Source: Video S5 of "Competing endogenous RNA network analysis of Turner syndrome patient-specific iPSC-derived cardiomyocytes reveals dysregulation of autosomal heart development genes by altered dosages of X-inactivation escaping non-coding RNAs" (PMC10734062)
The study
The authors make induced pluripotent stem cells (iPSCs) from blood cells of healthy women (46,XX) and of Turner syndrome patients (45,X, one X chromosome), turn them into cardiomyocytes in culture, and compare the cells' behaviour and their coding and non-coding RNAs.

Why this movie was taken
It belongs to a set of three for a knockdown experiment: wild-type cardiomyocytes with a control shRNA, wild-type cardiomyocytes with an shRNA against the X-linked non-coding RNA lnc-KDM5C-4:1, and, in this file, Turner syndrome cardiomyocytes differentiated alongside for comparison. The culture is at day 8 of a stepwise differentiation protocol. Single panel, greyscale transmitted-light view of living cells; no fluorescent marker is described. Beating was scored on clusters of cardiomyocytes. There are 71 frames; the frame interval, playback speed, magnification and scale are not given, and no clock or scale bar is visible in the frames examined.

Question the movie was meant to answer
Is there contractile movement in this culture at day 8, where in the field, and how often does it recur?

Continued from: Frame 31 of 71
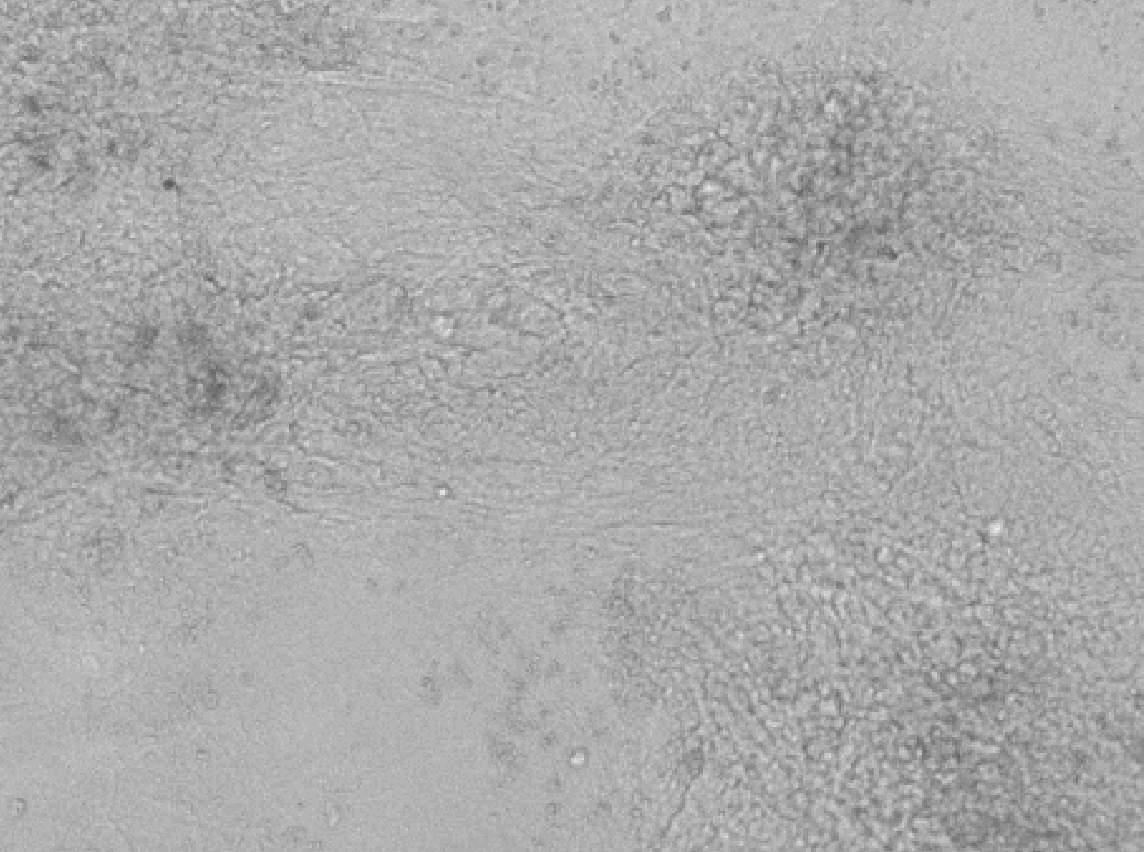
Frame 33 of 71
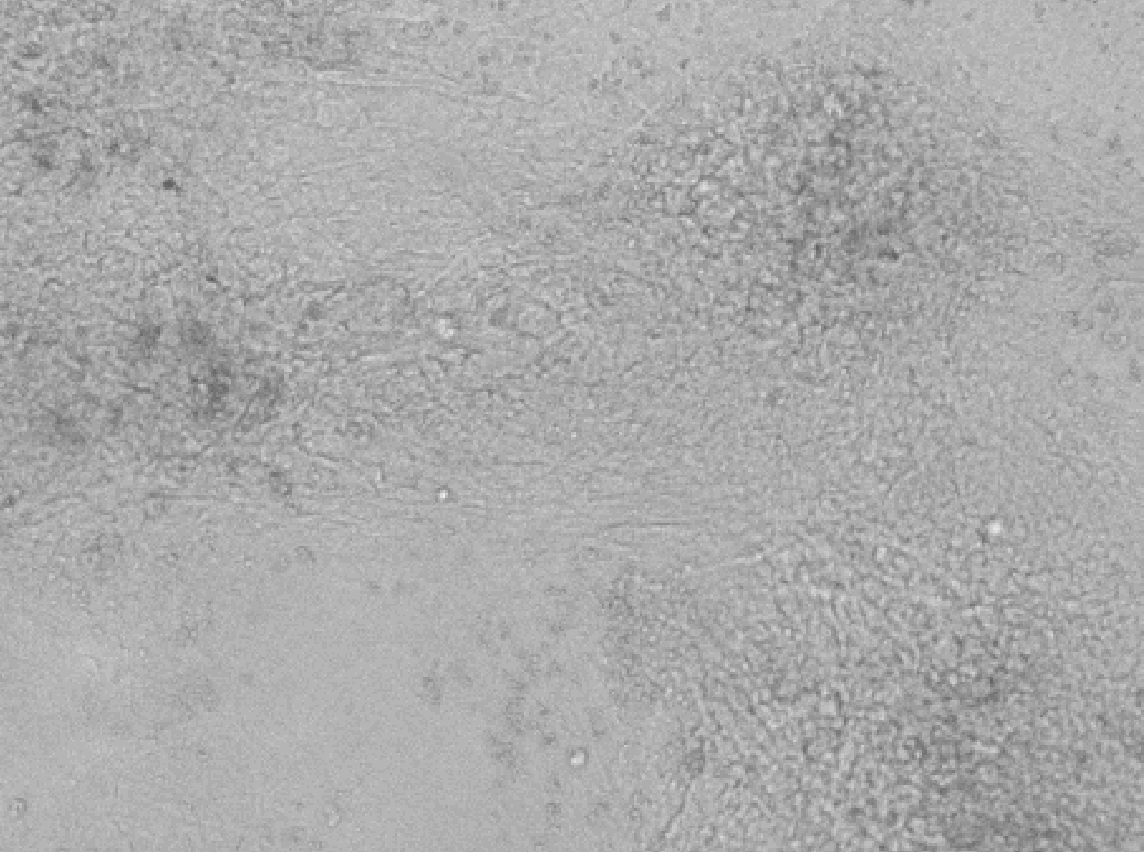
The third beat is held through frame 32 and the whole culture then relaxes by frame 33. At frame 32 every mound is still fully contracted. At frame 33 the upper and far-side mounds are back within about 0.3% of their resting area, the sheet bodies have returned toward the thin area, and the tissue between the upper and lower mounds is almost at its resting length.

In this beat the lower mound does not visibly lag in letting go. All mounds pass from full contraction to near rest in a single step, whereas the two earlier releases showed the upper mound loose and the lower one still tight. Either relaxation was more synchronous this time, or a frame is missing from the recording at this point and the intermediate state was not captured; the second is likelier given how consistent the earlier order was. Probably the same process is at work, with calcium cleared and cross-bridges detaching throughout the tissue.

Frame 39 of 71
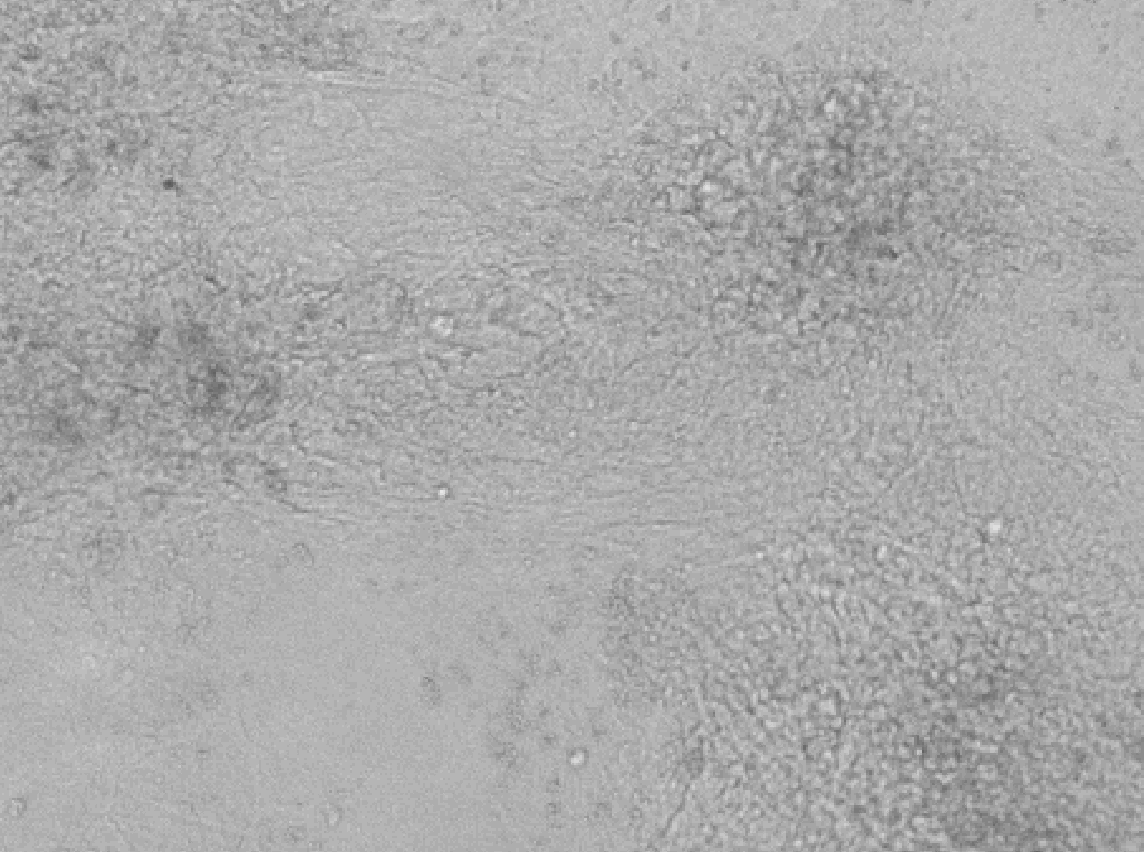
The culture rests for five frames and then contracts a fourth time. Frames 34 to 38 are quiet apart from a first hint at frame 38, when the edges of the far-side mounds draw in very slightly. By frame 39 the upper mound has shortened by about 5%, the far-side mounds by about 3 to 5% and the lower mound by about 1%. The sheet bodies are pulled toward the far-side mounds and away from the thin area.

The upper mound looks denser and crisper because its cells are packed closer together. The onset completes more in one step than in earlier beats, with the lower mound already engaged, so a frame may again be missing. Within that limit the order still holds, since the tissue at the lower mound's lip has moved least of the way. The interval since the previous onset is about eleven frames, longer than the nine before. Probably the pacemaker interval lengthened a little, though uneven frame timing could add to it.

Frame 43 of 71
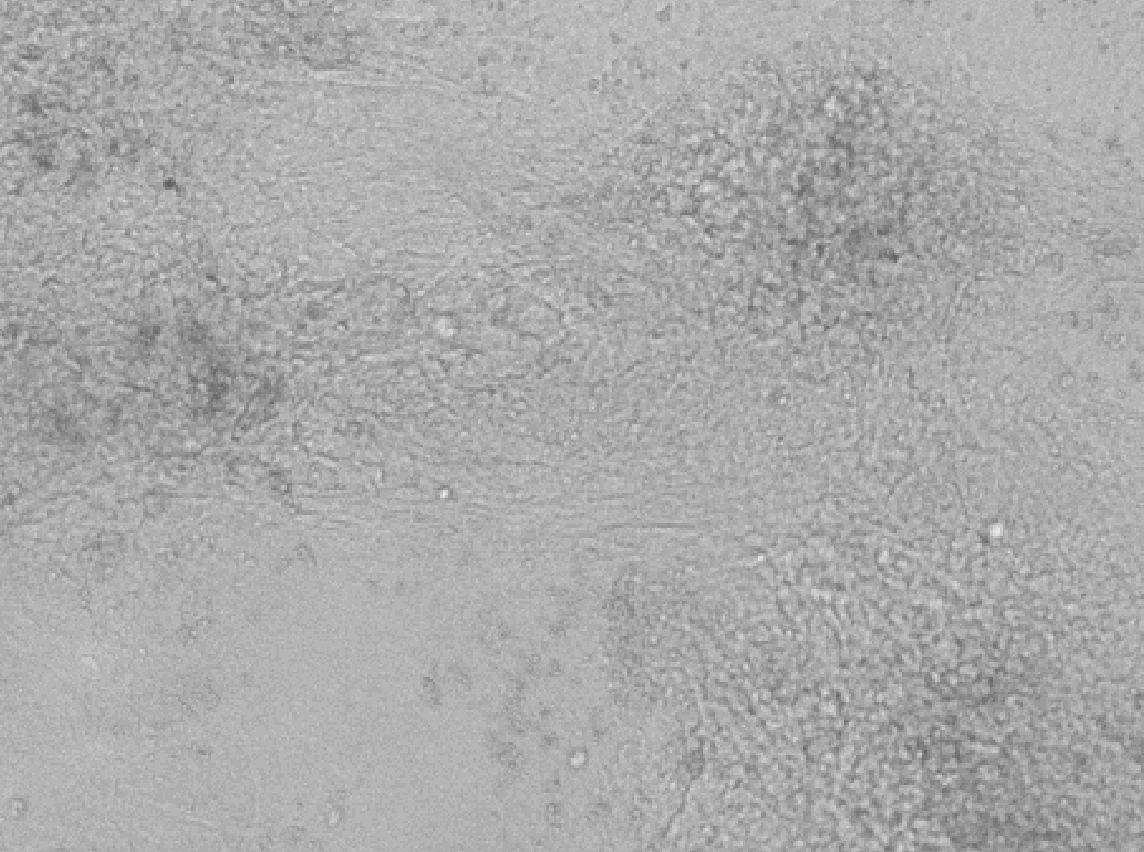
The fourth contraction is held for about three frames and then released, upper and far-side mounds first. From frame 40 to frame 42 the upper mound stays about 6% smaller in area than at rest and the far-side mounds remain drawn in. At frame 43 the upper mound has lost more than half of its shortening and the lower far-side mound more than two thirds, while the lower mound's lip is at its tightest of this beat.

The small body between the upper and lower mounds therefore jumps toward the lower mound. It is not a new pull but the effect of one side letting go before the other. The sheet bodies return toward their resting positions at the same time. The early releases at frames 13 and 23 showed the same order, which makes the delay of the lower mound a stable feature of this culture. Probably calcium transients start later there and so end later, and the cells between mounds are passively stretched and then recoil.

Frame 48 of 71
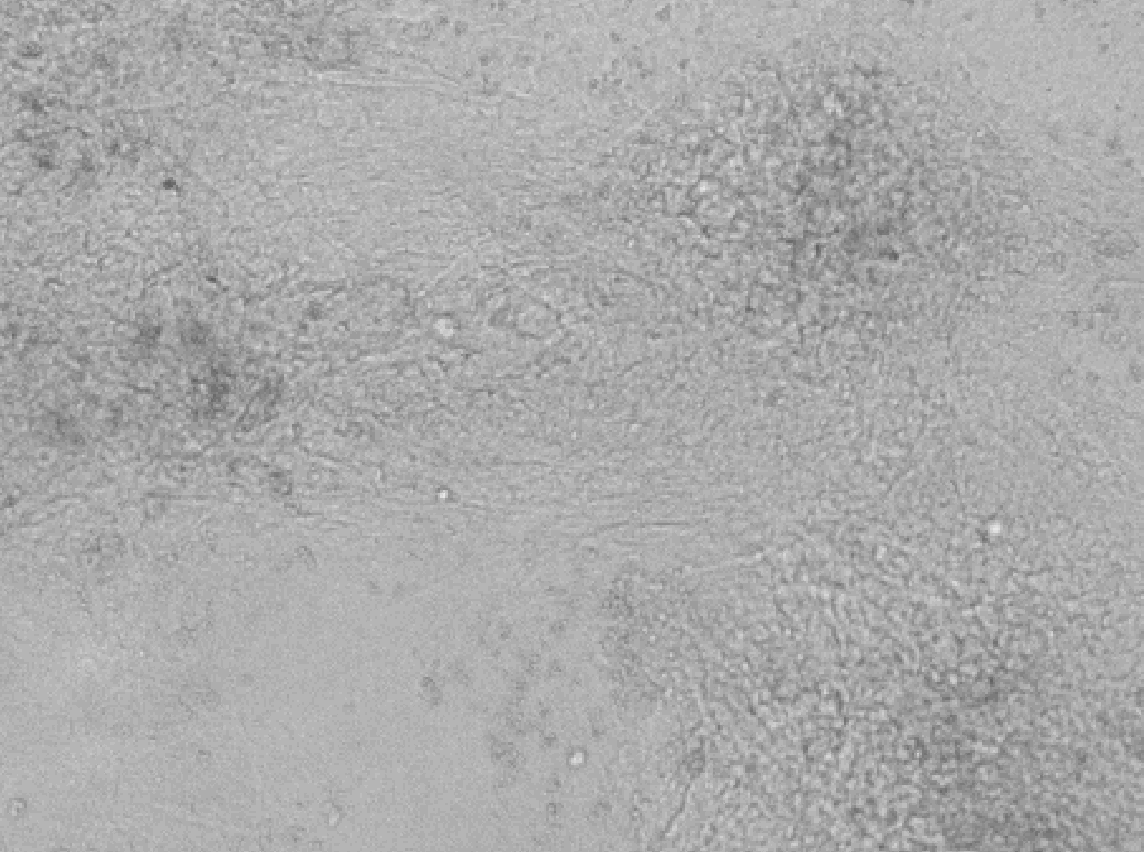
The lower mound completes its relaxation and the culture comes to rest. At frame 44 the upper and far-side mounds are already within about half a percent of their resting area, while the lower mound's lip still holds about 1% of shortening and the tissue next to it is still displaced toward the lower mound. By frame 45 both have nearly returned, and from frame 46 to frame 48 only a small residue fades.

Relaxation is thus quick at first and then slow, as in earlier beats. The quick part probably reflects calcium uptake into the sarcoplasmic reticulum and cross-bridge release, and the slow tail the removal of remaining calcium or viscous recoil of matrix; this movie cannot tell these apart. The rest that follows is electrical diastole in mechanical terms, when no mound shortens, and slow depolarisation toward the next beat is probably under way unseen.

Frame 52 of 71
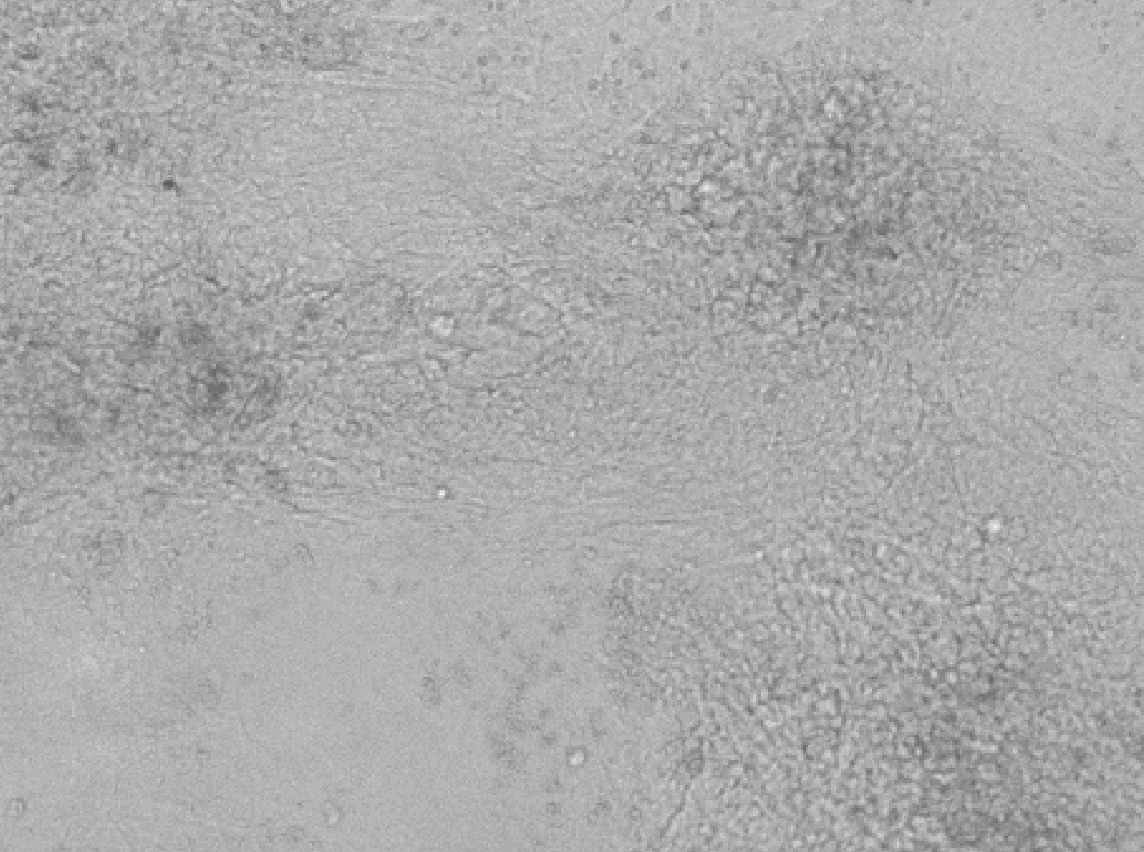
The culture stays at rest until frame 50 and then begins a fifth beat, caught early enough to show its order. At frame 51 the two far-side mounds are already drawing in: their edges have moved up to about half of their full excursion, and the nearest sheet body moves with them. The upper mound has barely started, at about 0.5% shortening, and the lower mound has not shortened at all. At frame 52 the upper mound reaches about 4%, the far-side mounds about 2 to 4%, and the lower mound only about 0.4%, its lip still being dragged toward the upper mound.

So shortening appears first in the far-side mounds, next in the upper mound and last in the lower mound. This fits excitation entering from the far side, or from beyond the field there, and spreading across the sheet. In other iPSC cardiomyocyte sheets, however, shortening can begin at several sites while one electrical wave crosses them (PMC7511828), so motion alone does not locate the pacemaker.

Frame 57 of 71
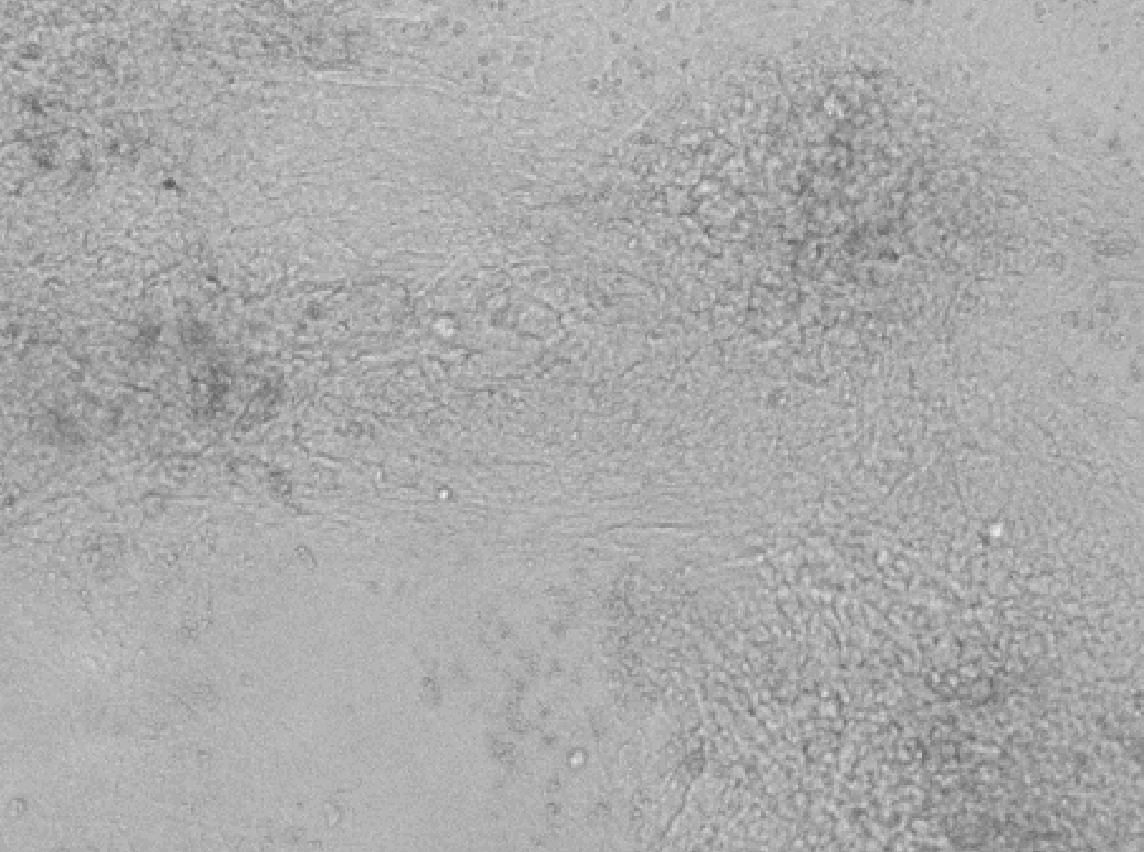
The fifth contraction peaks, is held, and is released over two frames. From frame 53 to frame 55 the upper mound is about 6% smaller in area than at rest, the far-side mounds are drawn in, and the lower mound has joined them at about 1.4%. At frame 56 the upper and far-side mounds begin to let go, the lower far-side mound having lost about half of its shortening, while the lower mound tightens slightly more because the opposing pull has weakened.

By frame 57 the early mounds are nearly relaxed and the lower mound still holds most of its shortening, so the tissue between it and the upper mound lies well toward the lower mound. This large displacement is the trailing end of the beat. Because the release spans two frames here, it shows the order clearly: far-side and upper mounds first, lower mound last. Probably the later cells have later calcium transients, and passive matrix shows the difference in tension as movement.

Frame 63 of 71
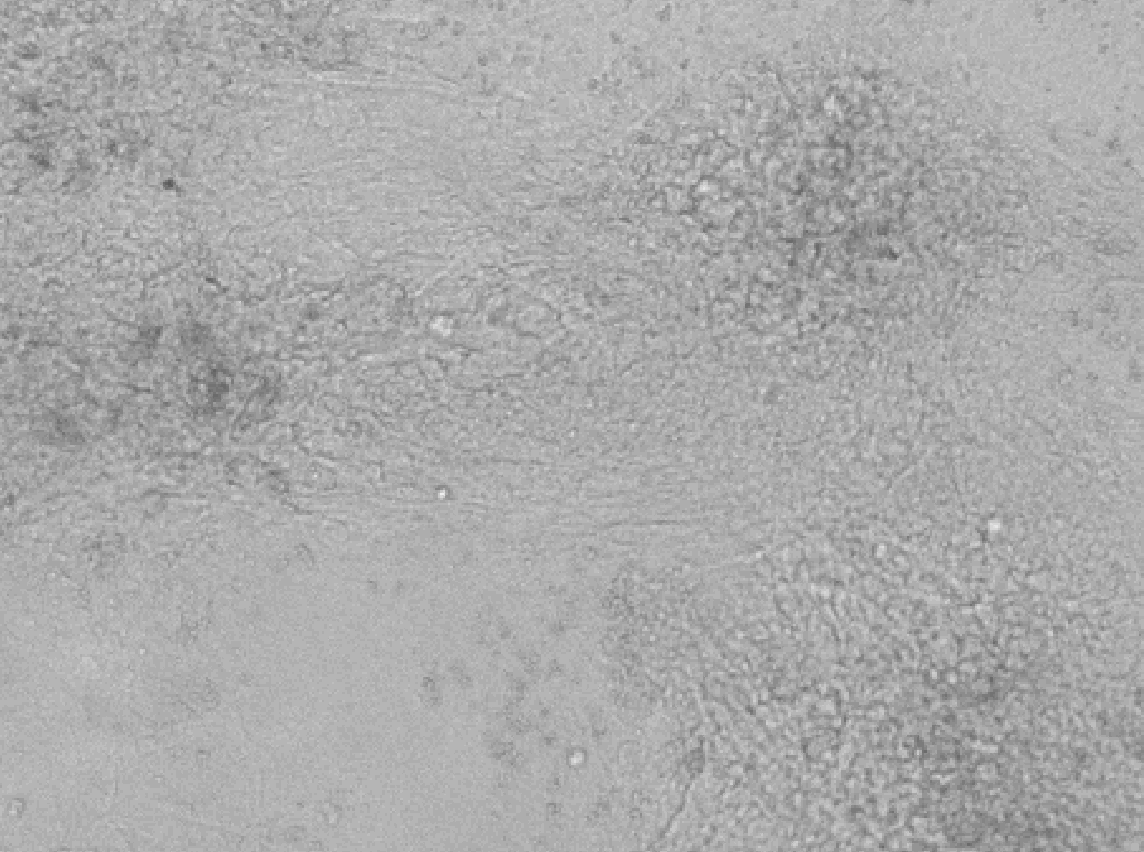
The lower mound relaxes, the culture rests, and a sixth beat begins at frame 63. At frame 58 all mounds are within about half a percent of their resting area, and through frame 62 the residue fades and nothing shortens. At frame 63 the far-side mounds draw in by about 2 to 3% and the upper mound by a little over 2%, while the lower mound has not begun to shorten and its lip is pulled toward the upper mound.

The far-side mounds look crisper because their cells are crowding together. The order matches the previous beat, with the far-side mounds slightly ahead of the upper mound. The interval between onsets is about eleven and a half frames, after one of about thirteen, so this stretch runs slower than the opening nine-frame rhythm. Probably the spontaneous rate drifts, as is common in immature cells, but uneven frame timing could produce part of this.

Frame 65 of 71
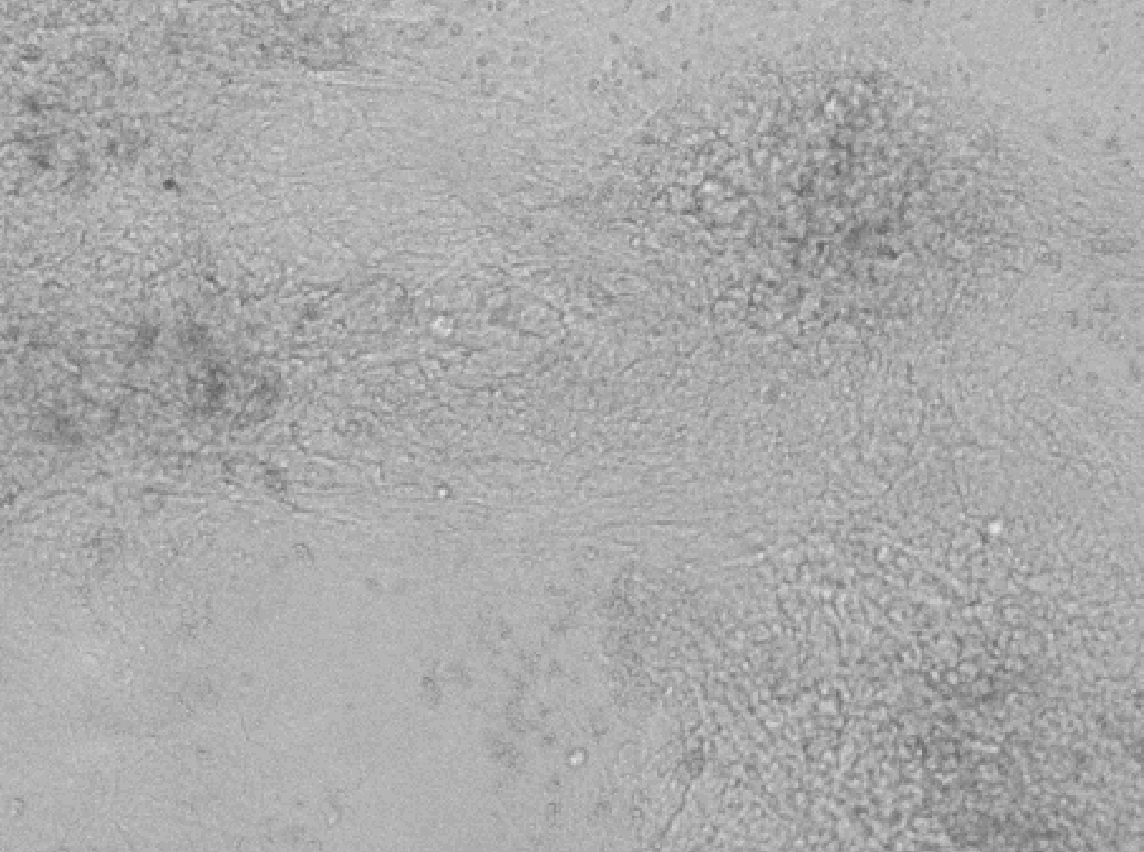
The sixth contraction builds to full strength across all mounds. By frame 64 the upper mound has shortened by about 5% and by frame 65 by nearly 6%, its flank facing the far-side mounds moving in toward the core. The far-side mounds shorten in step with it and keep the sheet bodies pulled toward them.

The lower mound engages last, reaching about 1.3% by frame 65. Its lip, first dragged toward the upper mound, now moves back the other way, and the tissue between the mounds lengthens by nearly 3%. The upper mound's contraction is therefore part of the shared beat and not a separate small one. Probably the same wave of excitation has reached the lower mound about one frame after the others, and myosin there is now working against tissue that is already under tension.

